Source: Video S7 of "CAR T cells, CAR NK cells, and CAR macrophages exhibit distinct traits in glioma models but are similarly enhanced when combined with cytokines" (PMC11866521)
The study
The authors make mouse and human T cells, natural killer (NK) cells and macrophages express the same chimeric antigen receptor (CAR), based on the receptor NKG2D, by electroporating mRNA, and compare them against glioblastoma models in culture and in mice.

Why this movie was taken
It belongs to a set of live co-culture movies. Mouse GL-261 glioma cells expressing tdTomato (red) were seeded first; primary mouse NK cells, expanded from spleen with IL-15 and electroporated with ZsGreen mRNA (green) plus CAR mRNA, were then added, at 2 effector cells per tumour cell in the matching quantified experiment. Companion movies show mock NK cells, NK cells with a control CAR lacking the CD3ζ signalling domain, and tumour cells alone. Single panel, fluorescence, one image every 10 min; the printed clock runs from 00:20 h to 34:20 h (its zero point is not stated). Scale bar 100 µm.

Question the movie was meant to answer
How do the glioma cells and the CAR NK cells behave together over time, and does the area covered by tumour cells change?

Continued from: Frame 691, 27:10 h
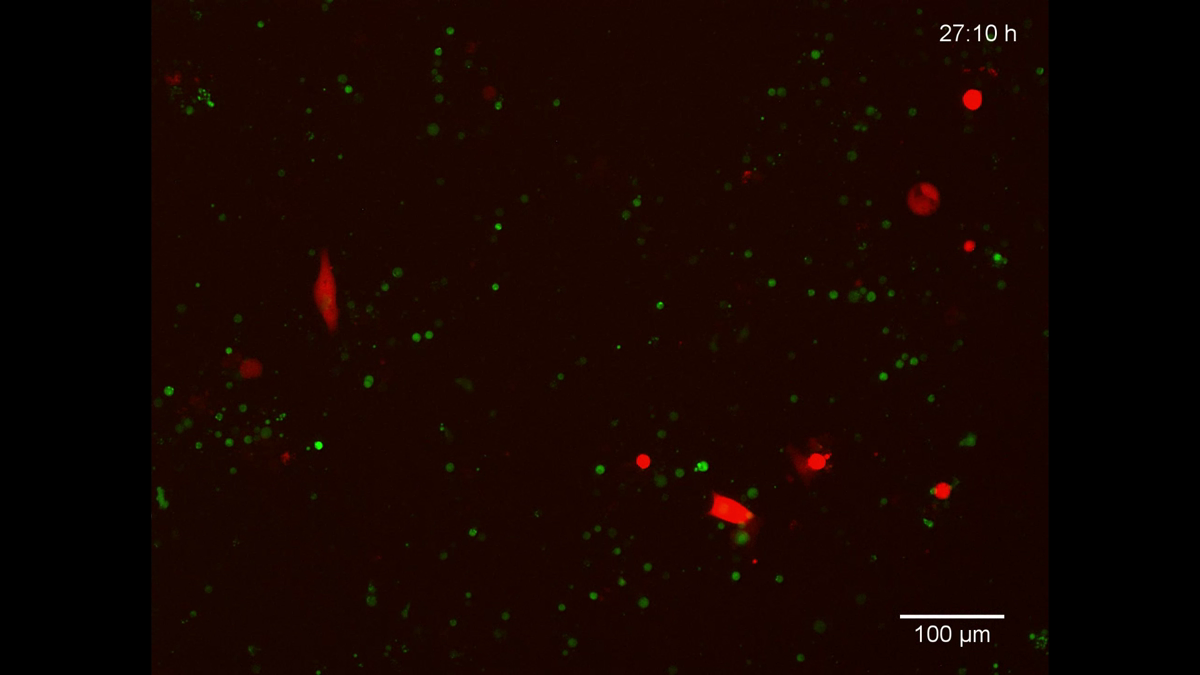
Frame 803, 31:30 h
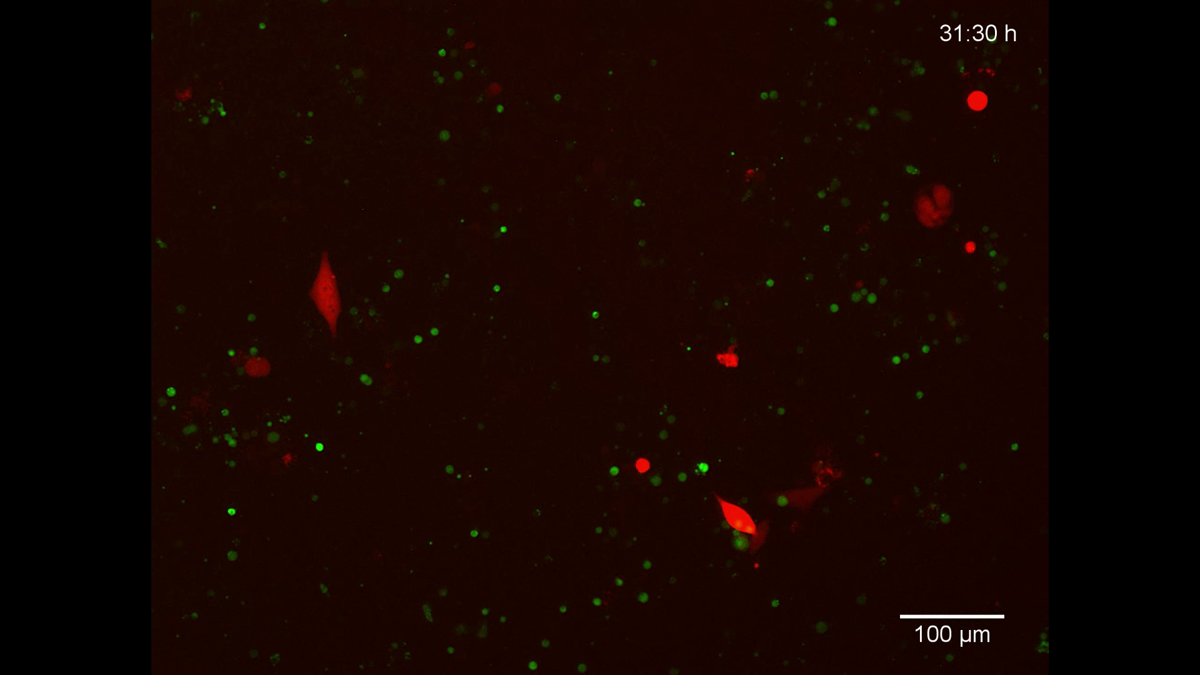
The surviving glioma cells are still remodelling and holding their attachments, but they are not visibly multiplying. The dim fanned cell outlasted its neighbour: the beaded body's bright core was gone by 27:50, leaving fragments, through rupture or detachment. By 30:40 the dim cell had lengthened away from those remains toward the bright blocky cell, which supports my reading that it is alive. The blocky cell kept its form until 30:00, then tapered into a spindle despite an NK cell persisting at its end, again suggesting ineffective contact. The left-flank spindle broadened slightly.

A bright sphere apparently travelled over 200 µm by 29:20, probably by passive transport because nearby NK cells stayed in place. It then settled, budded, put out a ragged tail by 30:40 and became lobed by 31:30, so either late blebbing or breakup is possible. The ringed body's cavities reorganised again. Fewer NK cells remain than at the peak, and most are small, round and nearly stationary with no clear further loss of ZsGreen, so killing pressure looks low because cells have stopped moving or died.

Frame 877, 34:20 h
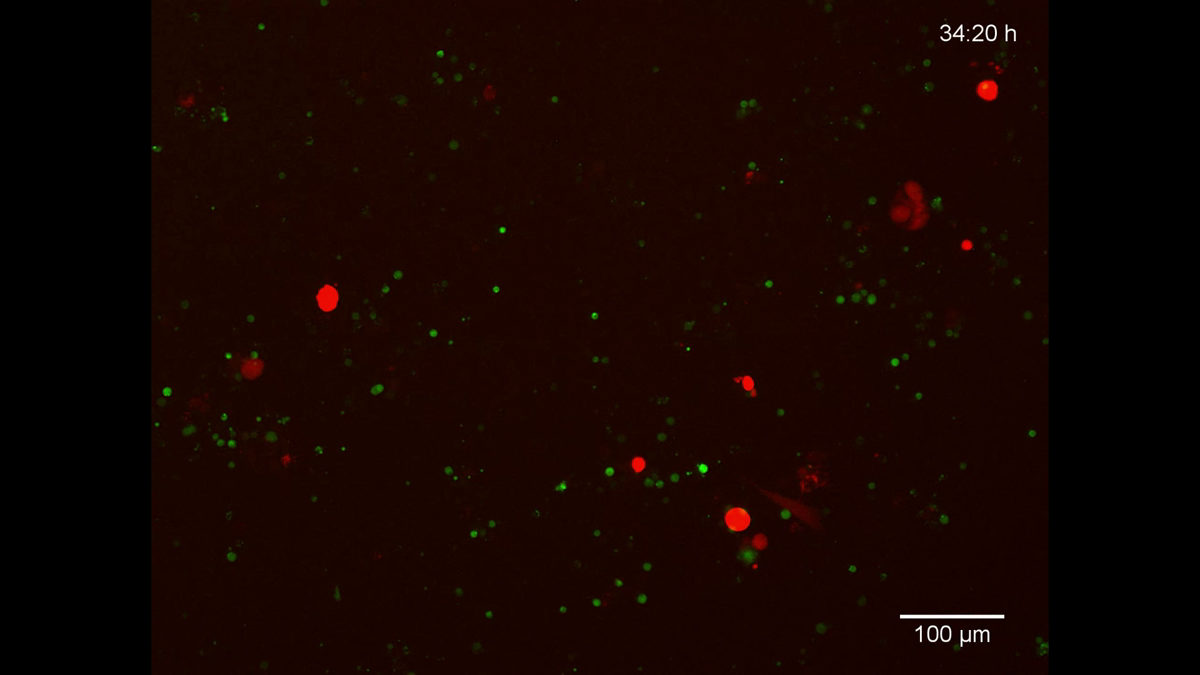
The few surviving glioma cells are rounding up again, so the culture ends with its tumour-covered area at about 5% of the start and no sustained regrowth visible, whereas the tumour-only companion field more than doubles over the same time. The bright spindle in the lower right group shortened by 32:30 and was a smooth sphere by 33:00, with an NK cell still beside it. Delayed killing is possible after that long contact, but so is mitotic rounding. A dim neighbour at its edge also rounded, while the longer dim cell stretched into a thin spindle and remains attached.

The left-flank spindle narrowed by 33:20 and became ovoid by 33:50 without an obvious NK cell attached. Mitosis is plausible about 15 h after its probable division, although its slightly uneven margin leaves early death open. Neither rounded cell has divided.

A small ZsGreen body, an NK cell or a fragment of one, stayed on the ringed body between about 32:20 and 33:50 while it shifted and was reshaped but remained intact. An elongated NK cell still appears near the lower right group at 33:30, so some remain mobile, although most are round and still.

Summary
NK cells crawl between adherent glioma cells and probably kill by delivering perforin and granzymes; the movie does not show which receptors they use. At 00:20 h most tumour cells were spread and NK cells were dispersed. By 00:50 h many tumour cells were retracting and blebbing, often with NK cells attached. By 01:50 h most had collapsed, sometimes one neighbour after another, although tumour-covered area was still about three quarters of its start. Dying cells then smoothed into spheres. One burst visibly, leaving a tdTomato haze at 02:50 h, and another leaked away in place from 24:20 h; others vanished by lysis or detachment. Area was halved by about 03:20 h and near a tenth by 09:50 h.

A few cells survived. Some rounded cells spread again between about 13:50 and 22:00 h, one after what looks like division at 19:10 h, but two had rounded again by 34:20 h. From about 09 h NK cells became small, round and slow, some fragmented, and their number fell, while those remaining kept their ZsGreen. The same rounding in the mock and signalling-deficient companion movies means that CAR signalling is not needed for it. Attack capacity probably waned as targets ran out and NK cell health declined, although a few NK cells stayed mobile.

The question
The movie answers the behavioural question clearly: NK cells contact glioma cells, many of which collapse within tens of minutes, and tumour-covered area falls to about 5% of its start without sustained regrowth. The 00:20, 01:50, 03:50 and 14:10 h frames show the fall; 34:20 h shows it lasting, with a few cells left. Early loss of area is mainly contraction; later loss mixes lysis with detachment and transport, so area is not a direct count of deaths.

The companion movies separate NK killing from CAR killing. Tumour cells alone more than double their area by 34 h, so the NK cells cause the loss. Mock NK cells halve the area by about 03:00 h and signalling-deficient CAR NK cells by about 04:40 h, both ending as low as, or almost as low as, the CAR culture. The CAR is therefore not required, and the study's text likewise reports NK killing independent of it. Whether it adds a little speed cannot be read from single fields with different NK densities; that needs matched replicates and death markers.

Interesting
1. Contraction can be reversible. One cell under an NK cell was ragged at 03:50 h, smooth by 04:10 h and collapsed by 04:40 h. Sublethal hits may add up, as reported for T cells [PMC8410835] and proposed for NK cells [PMC9388638]. Confidence is moderate for the reversal, low for the mechanism. Test with calcium, perforin-pore and caspase reporters while counting NK contacts.

2. Some rounded bodies are living cells. A left-flank sphere, smooth for hours, split in two at 19:10 h, and a single spindle lay there by 21:50 h. A lower right sphere became two-lobed from 12:40 h, merged and spread by 14:40 h. Both may be divisions whose daughters refused, which could leave binucleate survivors that seed relapse. Confidence is high for re-spreading, fairly high for the left-flank division, low for refusion. Test with nuclear and membrane reporters, a viability dye and regrowth after sorting.

3. The ringed body lasted throughout, repeatedly crumpling and refilling. It may be a vacuolated cell exchanging water, or a partly emptied cell that resists clearance. Confidence is high for persistence, low for viability. Test with membrane-potential and lysosomal dyes, and macropinocytosis or vacuolar ATPase inhibitors.

